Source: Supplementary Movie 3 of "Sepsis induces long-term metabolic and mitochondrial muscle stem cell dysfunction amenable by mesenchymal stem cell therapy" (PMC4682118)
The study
The authors induce sepsis in mice by caecal ligature and puncture (CLP) and study muscle regeneration and satellite cells (muscle stem cells), in the animal and in culture.

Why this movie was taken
It is one of four time-lapses that combine cells from healthy or septic mice with serum from healthy or septic mice. Here, satellite cells from a control (healthy) Tg:Pax7nGFP mouse were sorted by FACS, plated overnight on Matrigel, and filmed in medium containing serum taken from septic mice 24 h after CLP. The view is a single greyscale transmitted-light panel (methods: bright-field and phase, 10x objective, 3x3 mosaic tiling); no fluorescence is shown. A vertical line in the background may be a tile border, but this is not stated. The printed clock runs from 0 to 3900 min. Methods give one image every 30 min, whereas the clock and frame count suggest about 20 min per frame, and some frames are repeated. Scale bar 50 µm.

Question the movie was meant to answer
How do satellite cells from a healthy mouse behave over time when cultured in serum from septic mice?

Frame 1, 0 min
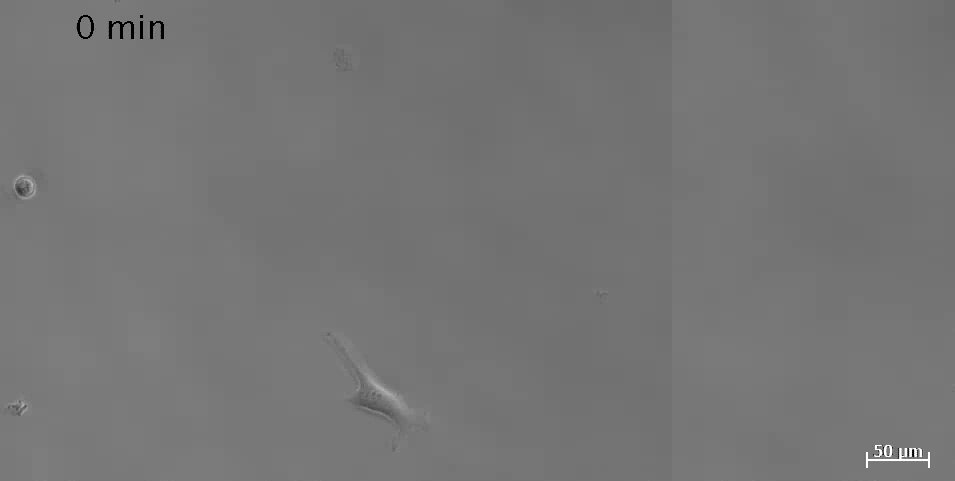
A satellite cell, the stem cell of skeletal muscle, has been taken out of its niche. In resting muscle it lies quiescent between the fibre and its basal lamina, marked by the transcription factor Pax7. From other work, injury or isolation activates it: it enlarges, switches on MyoD, migrates, and takes a day or more to reach its first division, after which its progeny cycle faster and eventually fuse into new fibres. Here the Matrigel supplies laminin and collagen IV for integrin adhesion, while serum from septic mice supplies circulating signals, probably including inflammatory cytokines. Because the donor was healthy, the test is whether the septic environment alone alters survival, movement and division.

At the start, one cell is firmly attached and polarised. It stretches over roughly 110 µm, with a long process at one end, thin branching protrusions at the other, and a thicker, granular body between, so its cytoskeleton is already pulling against the matrix. This suggests it left the compact quiescent form during the overnight plating, though a single frame cannot show its direction of travel or its cell-cycle stage. A small rounded cell far from it, about 17 µm across, has not spread; it may be a late-attaching satellite cell or a dying one. With so few neighbours, contact between cells should matter little for now.

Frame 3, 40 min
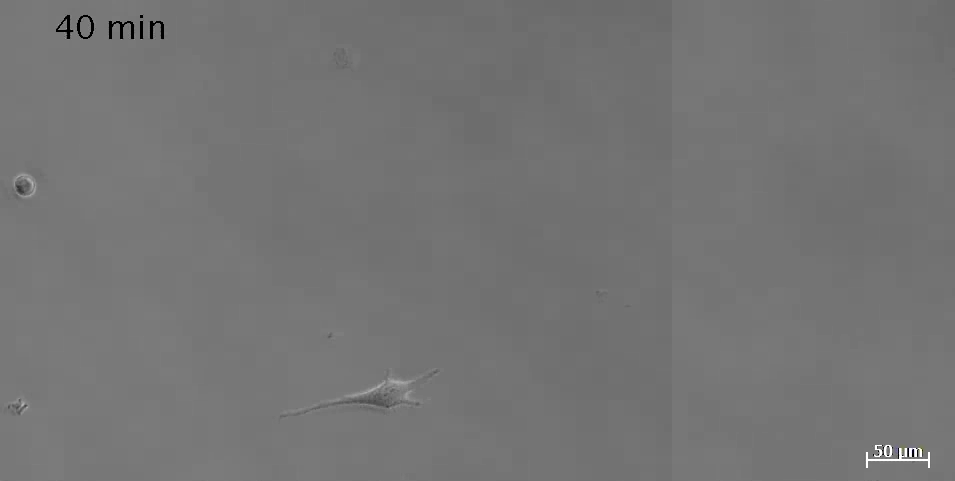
The satellite cell is probing its surroundings and changing its axis, without yet travelling. Within 20 min it withdraws the long process, leaving a speck where the tip had been, and becomes multipolar with several short projections. By 40 min it has lost the projection on its lower side and kept an opposed set: one process lengthened by about 35 µm in 20 min, with two shorter branches at the other end. The cell now spans about 130 µm, yet its body has barely moved.

This pace fits fast cytoskeletal remodelling: probably actin-driven extension with integrin adhesion at the new tips, and myosin contraction pulling back the old process as its adhesions release. The speck may be membrane torn off at a stubborn adhesion, or debris already there.

So early exposure to septic serum has not stopped this cell from reshaping, though one cell cannot show whether it is slowed. The rounded cell still has not spread.

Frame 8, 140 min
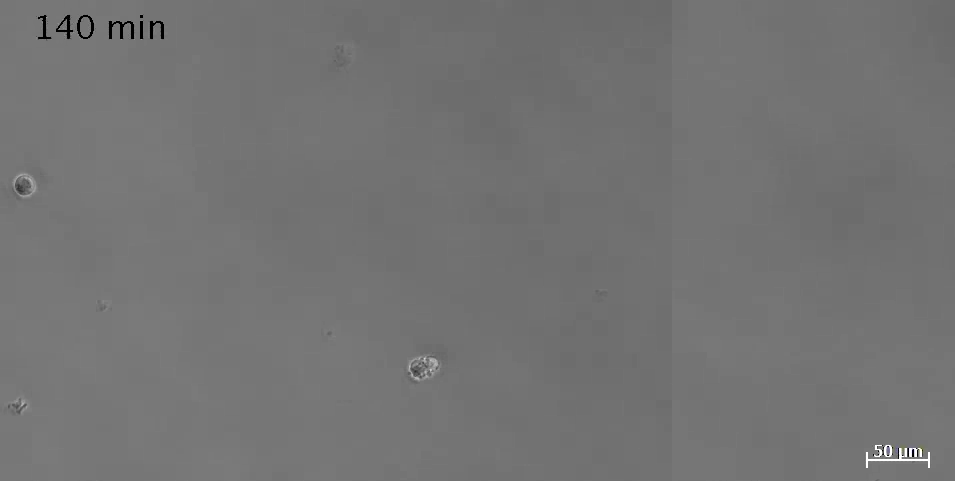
The satellite cell first crawls, then gives up its attachments, most likely to divide. Up to 80 min it draws in the long process and advances its branched end, moving its body roughly 20-25 µm, so the branched end was the front and the long process became a tail. By 100 min it has rounded up, with one short stub remaining. At 120 min it is a smooth sphere about 20 µm across, and by 140 min it is slightly elongated, with a lumpy surface and a coarse interior.

Rounding this fast needs adhesions to be released and actomyosin to contract at the cortex. A smooth sphere that starts to bleb and lengthen within 20 min fits mitotic rounding followed by the cortical blebbing of late mitosis. Apoptosis, in which caspase-activated ROCK drives blebbing, remains the alternative, because no clear furrow or separate daughters can be seen yet. Paired daughters that respread would show that it was division. The septic serum cannot be blamed or credited from one cell.

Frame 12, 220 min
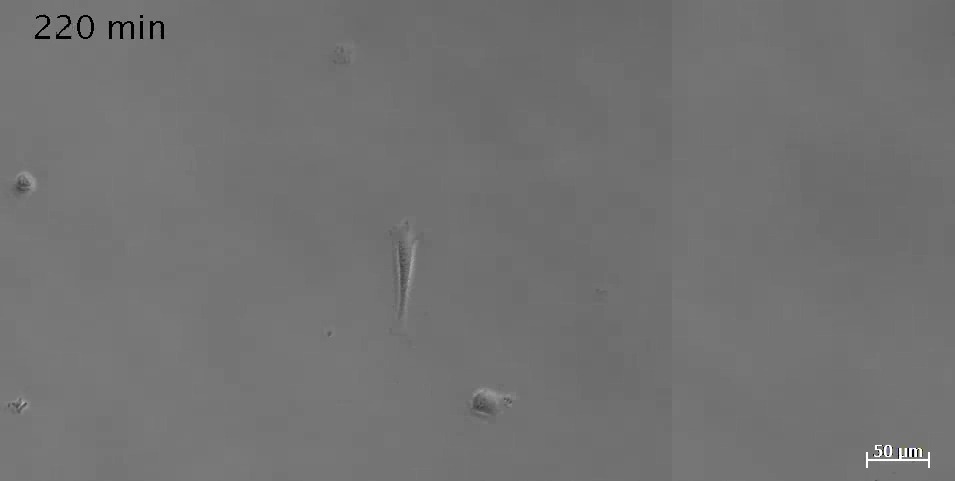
The satellite cell has divided, and its two daughters are already migrating apart, so the blebbing at 140 min was probably late mitosis. By 160 min flat, spread cytoplasm surrounds a small round body, probably one daughter respreading while the other is still round. By 180 min two polarised cells lie about 35 µm apart, with no other cell near enough to be a likely source.

Each daughter then moves about 40-50 µm in opposite directions by 200 min, which is very fast if the clock is right. Rebuilt integrin adhesions and actin protrusion probably drive this, perhaps with contact repulsion. Their behaviour then diverges: one stretches to about 80-90 µm, while the other shifts sideways and becomes compact, keeping a short projection.

Septic serum therefore permits mitotic exit and migration here, but the cell probably entered the cycle before filming. Shape alone cannot reveal different daughter fates.

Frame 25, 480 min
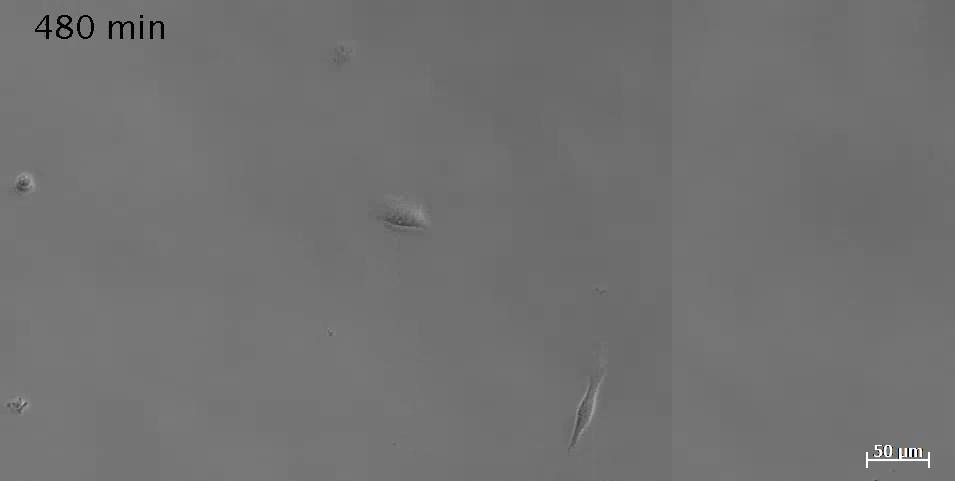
Both daughters keep migrating by repeatedly rebuilding their polarity. One runs about 50 µm toward its sister by 260 min, stalls, and stretches into opposed processes spanning roughly 160 µm at 360 min. It then withdraws the end nearer the sister and reverses, covering about 90 µm from 400 to 480 min and finishing as a compact cell with a broad, thin lamella on the side away from her. Probably two competing actin-driven fronts pull against each other until adhesions at one end release and myosin contraction brings that end in. It turns without touching its sister, so contact repulsion is not needed here.

The sister moves roughly 80 µm sideways by 360 min, alternating stretched and compact forms, then stays nearly in place as a spindle. A refractile spot in the first daughter at 400-440 min may be a vacuole; it moves on regardless.

Over five hours after dividing in septic serum, both daughters remain attached and motile, and neither has divided again.

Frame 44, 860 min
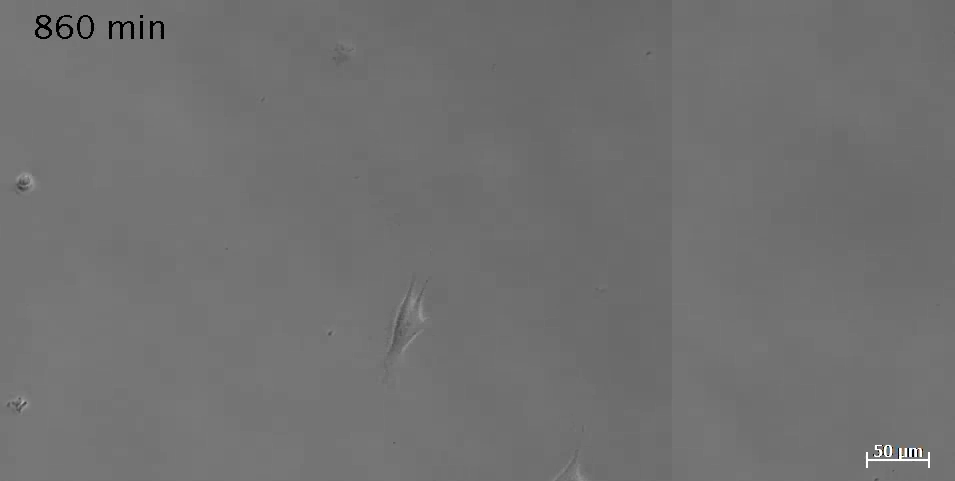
Both daughters keep migrating by switching which end leads. The first daughter follows its 480 min lamella about 30 µm further from its sister by 540 min, stretches almost in place until 600 min, then moves roughly 50 µm back. At 680-740 min it has a broad fan at one end and a thin tail at the other, yet its body hardly advances. By 800 min the tail end has become the broad front and the old fan is drawn into two trailing strands, as the cell moves about 40 µm. Probably Rac-driven actin protrusion shifts to that end while myosin contraction retracts the other, so a fan alone does not predict travel.

The sister makes a similar swap between 600 and 680 min, then largely leaves the field, which is not loss by death. Neither visibly divides about 11 h after the first division; activated satellite cells often cycle in around 10 h, so delay cannot yet be claimed. The rounded cell has never spread and is probably non-viable.

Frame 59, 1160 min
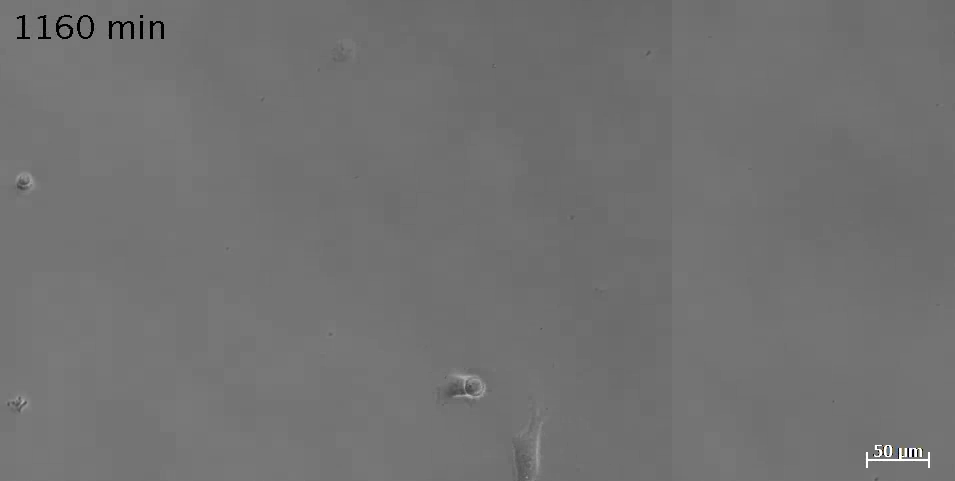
The first daughter goes through her own division, about 16 h after the one that produced her. She crawls roughly 35 µm by 920 min, turns toward her sister, and by 1060 min is spread wide with thin trailing strands. She then stretches a thin process toward her sister, and by 1120 min has rounded into a smooth sphere about 21 µm across beside her, as cells do when they release adhesions and stiffen the actomyosin cortex for mitosis. At 1140 min the sphere is two touching round bodies of similar size, so an actomyosin ring has probably just split her. By 1160 min one body is still round, about 17 µm across, while flat cytoplasm has spread beside it, the same arrangement seen at 160 min. The pair lies about 50 µm from where the sphere was, so rounded cells hold the matrix loosely enough to shift.

The sister, whose process stayed in view while her body was out of the field, returns from 880 min and remains attached, elongated and undivided.

On cultured fibres, satellite cells took 10 h on average between first and second divisions, but anything from 5 to nearly 18 h (PMC3157006). Sixteen hours is therefore long but within that range, and one lineage without control serum cannot show that septic serum slows it.

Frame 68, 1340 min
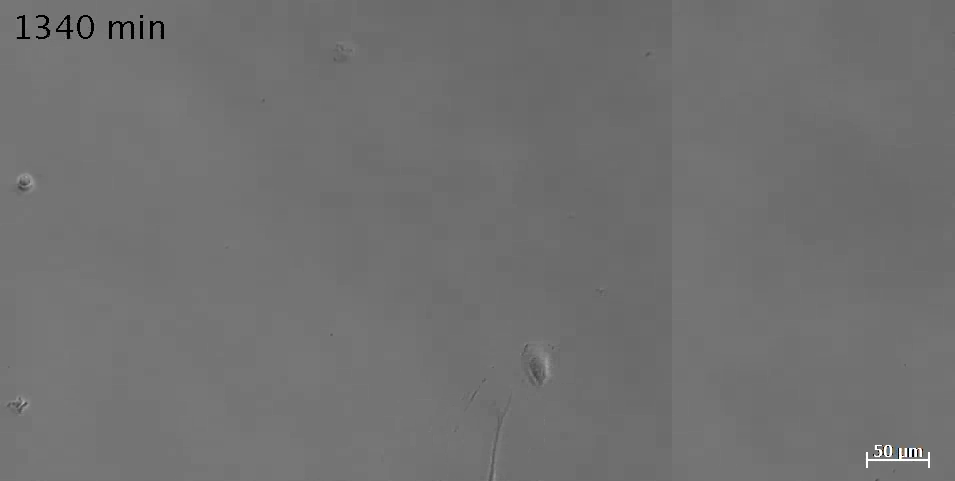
Both first-generation daughters have now divided in septic serum, about two hours apart. By 1180-1200 min the first daughter's two progeny are separate, spread cells. Her sister then rounds into a smooth sphere by 1240 min, shows a second, smaller lobe at 1260 min, and by 1280 min is two compact bodies still joined by a thin neck, best read as a second division. At 1300 min a strand still links them, probably an intercellular bridge being pulled out as they crawl apart. The two cycles, about 16 and 18 h, are close. Whether the serum lengthens them still needs a control.

The first pair migrates side by side, with broad fronts and long, thin tails. Probably actin drives the fronts forward faster than rear adhesions release. Their bodies leave the field by 1320 min. One tail has broken into pieces by then, leaving a rod of cytoplasm on the matrix; the other still runs unbroken out of the field at 1340 min, so it probably remains part of its cell.

One daughter of the sister moves roughly 50 µm the opposite way by 1320 min, then begins spreading a thin lamella. Her twin has left the field, so absence does not mean death.

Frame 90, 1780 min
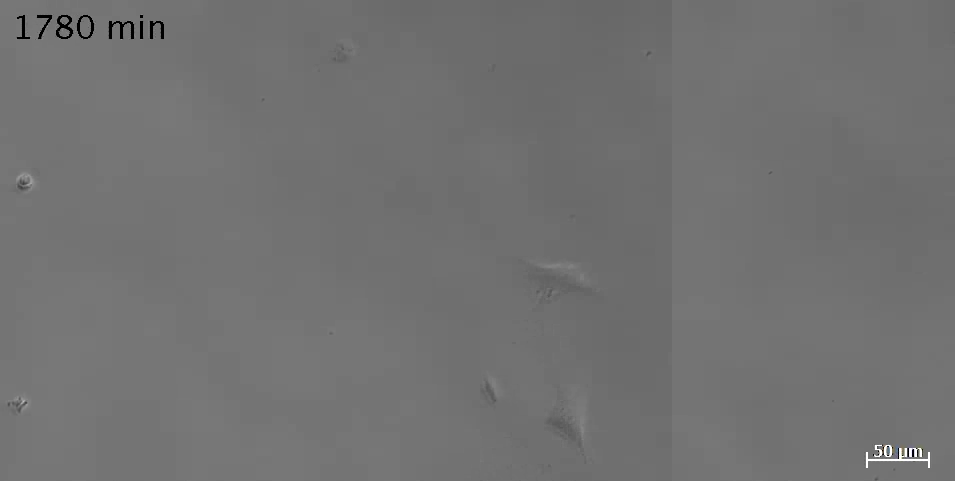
The sister's remaining daughter meets the tail of a cell outside the field, then reverses and migrates away. By 1420 min she stretches about 80 µm, with a side process reaching the tail. By 1440 min the tail has been severed: a piece about 35 µm long is left touching her and no longer continues out of the field, and by 1480 min it has contracted into a compact, star-shaped body. She then travels roughly 85 µm toward her former long process, developing a fan and tail before spreading broadside by 1780 min, with granular material behind her, probably torn retraction fibres. Rac-driven protrusion probably takes over opposite the contact. One encounter fits contact inhibition of locomotion, but her opposing process was present at first contact, so chance polarity reversal remains possible.

The severed piece shortens, shifts about 25 µm and persists as a spindle, so it probably keeps a working actomyosin cortex. Its origin in a tail makes an anucleate fragment likely, though a nucleus cannot be looked for here. The rod from the other tail slides about 50 µm along its own line and out of the field by about 1540 min, perhaps pulled by the cell that shed it.

Two spread cells enter nearby by 1560 min, plausibly returning kin; one remains and advances. No cell visibly divides here, but motility persists in septic serum.

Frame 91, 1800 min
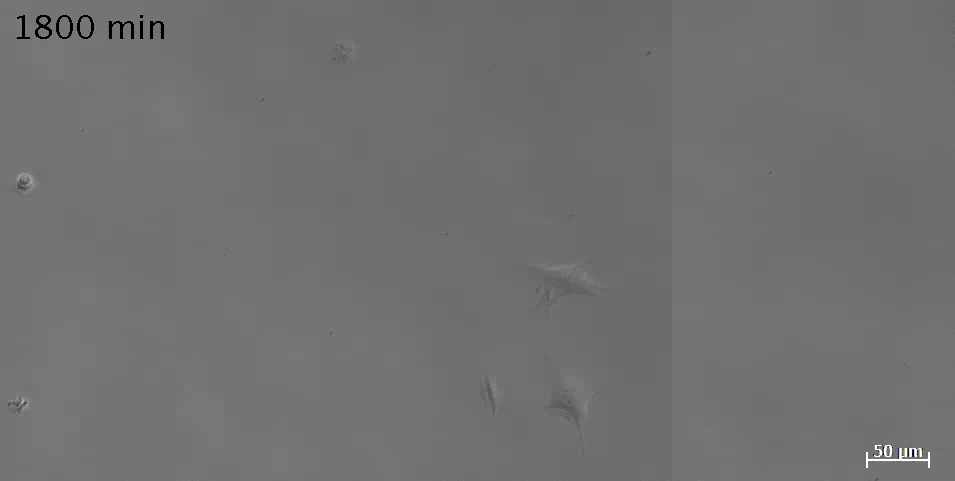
The newly arrived satellite cell, probably returning kin, is crawling toward the sister's remaining daughter. In 20 min its body advances roughly 20 µm, a faint pointed protrusion forms ahead of it, and the rear narrows into a thin tail. Probably actin assembly drives the front while myosin contraction pulls the body forward against rear adhesions that have yet to release. A gap of about 30 µm still separates the two cells, so nothing here tests contact repulsion.

The remaining daughter barely travels. She stays spread broadside, but her body looks fuller and the granular material behind her now joins it as a short, ragged process. I called this torn retraction fibres at 1780 min; it is better read as a tail still attached and being drawn in, though some residue may remain.

The small spindle lengthens slightly, to about 30 µm, without clearly moving, which leaves open whether it is a fragment or a small cell. No cell rounds or divides.

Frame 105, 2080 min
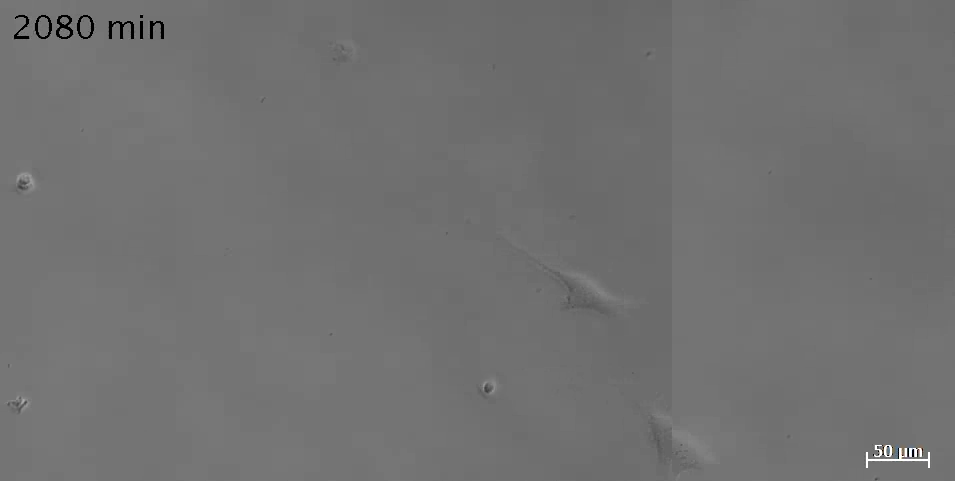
The newly arrived satellite cell gives up its approach to the sister's remaining daughter and crawls away, covering roughly 95 µm, mostly after 1900 min. It turns broadside by 1840 min with no visible contact, so very thin protrusions, a diffusible cue or simply chance repolarisation could explain the turn. It then travels with a broad lamella ahead of a dense body, probably as Rac-driven actin assembly spreads across its new front.

The remaining daughter moves only about 20 µm but stretches to roughly 125 µm, with a long thin tail by 2080 min. Her ragged process disappears and leaves granules on the matrix, so some was shed rather than all drawn in. About 13 h after her birth, she is still short of the earlier 16-19 h cycles.

The small spindle rounds into a sphere about 13 µm wide by 1940 min and stays so, too small and too long rounded to resemble the earlier mitoses. It has probably lost adhesion, as a fragment or dying cell.

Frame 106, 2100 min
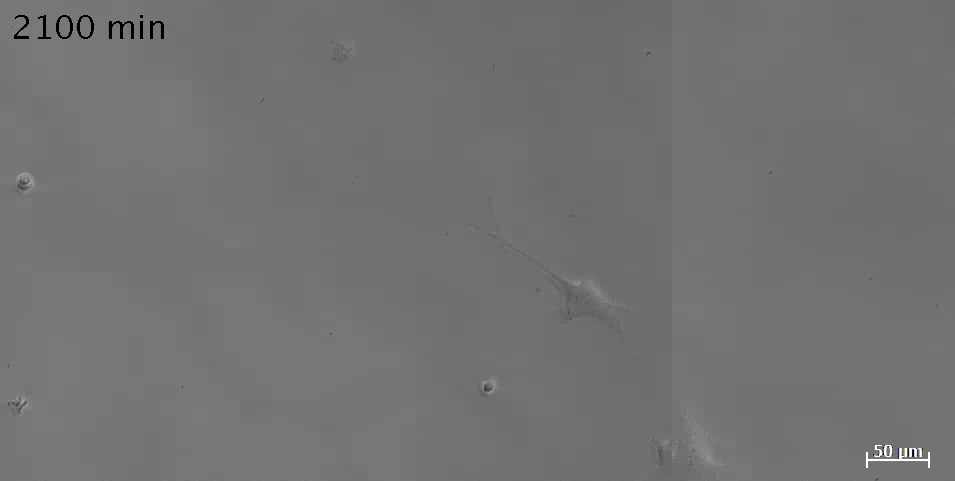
The sister's remaining daughter is extended at both ends without travelling. Her long thin process now reaches about 25-30 µm further and ends in a fork, while the opposite end splits into two pointed protrusions. She spans roughly 150 µm, yet her body hardly moves. The whole image sharpens in this frame, so part of the faint fork may have been present but hidden 20 min earlier, and its growth rate is uncertain. It could be an active protrusion or a tail with branched attachments. Probably both ends are held by adhesions to the matrix and pull against each other, as in earlier stretched phases that ended when one side withdrew. Which end will win cannot be told from this shape.

Her probable kin continues away and is partly out of the field: its rear edge draws in about 25 µm while a broad lamella remains spread, so its leaving is migration and not detachment.

The small sphere stays rounded, in keeping with lost adhesion. No cell rounds for mitosis, and motility persists in septic serum.

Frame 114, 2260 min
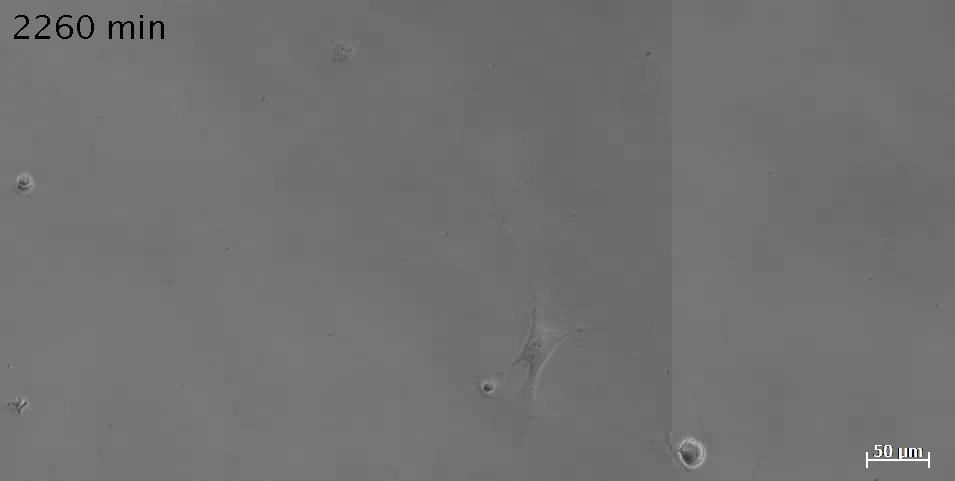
The newly arrived satellite cell has probably entered mitosis. It is still broadly spread at the field's edge at 2240 min, then within 20 min a smooth sphere about 23 µm across lies there, as adhesions released and the actomyosin cortex contracted. The size resembles the earlier mitotic spheres. If it is kin born around 1140-1280 min, its age of about 16-19 h fits the earlier cycles. Death remains possible until two daughters separate.

The sister's remaining daughter resolves her tug-of-war by pulling away from the forked process, moving her body about 60 µm. By 2160 min she has turned, with a broad front opposite the thinning strand; she pauses until 2200 min, then advances and becomes multipolar. The forked process therefore ends as a tail, probably because its adhesions lost out to new ones at the front. At about 16.5 h old, she has not rounded.

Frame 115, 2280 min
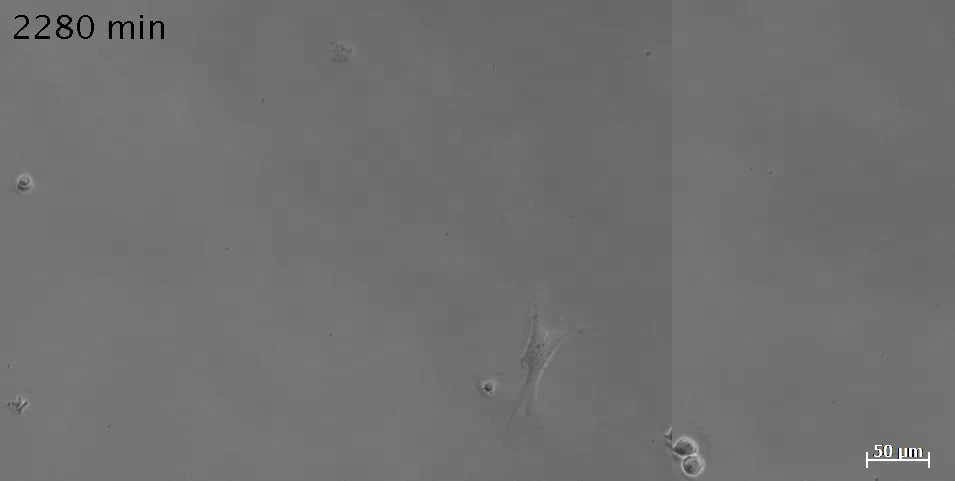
The newly arrived satellite cell has divided, which confirms the mitosis suspected at 2260 min. Its single sphere is replaced within 20 min by two touching, smooth, round bodies, each about 18 µm across. That is close to what an equal split of a 23 µm sphere predicts, and it argues against apoptotic blebbing or fragmentation. An actomyosin ring has probably just pinched the cell in two, though a remaining midbody bridge would not be visible here. Neither daughter has begun to respread, so their adhesions are probably not yet rebuilt. Going from spread at 2240 min to two bodies in about 40 min is similar to the sister's division. If this cell is kin, the lineage is now in its third round of division in septic serum, with cycles still near 16-19 h.

The sister's remaining daughter extends her leading end by roughly 15 µm and loses a short side projection, becoming more elongated with little body movement. She has not rounded.

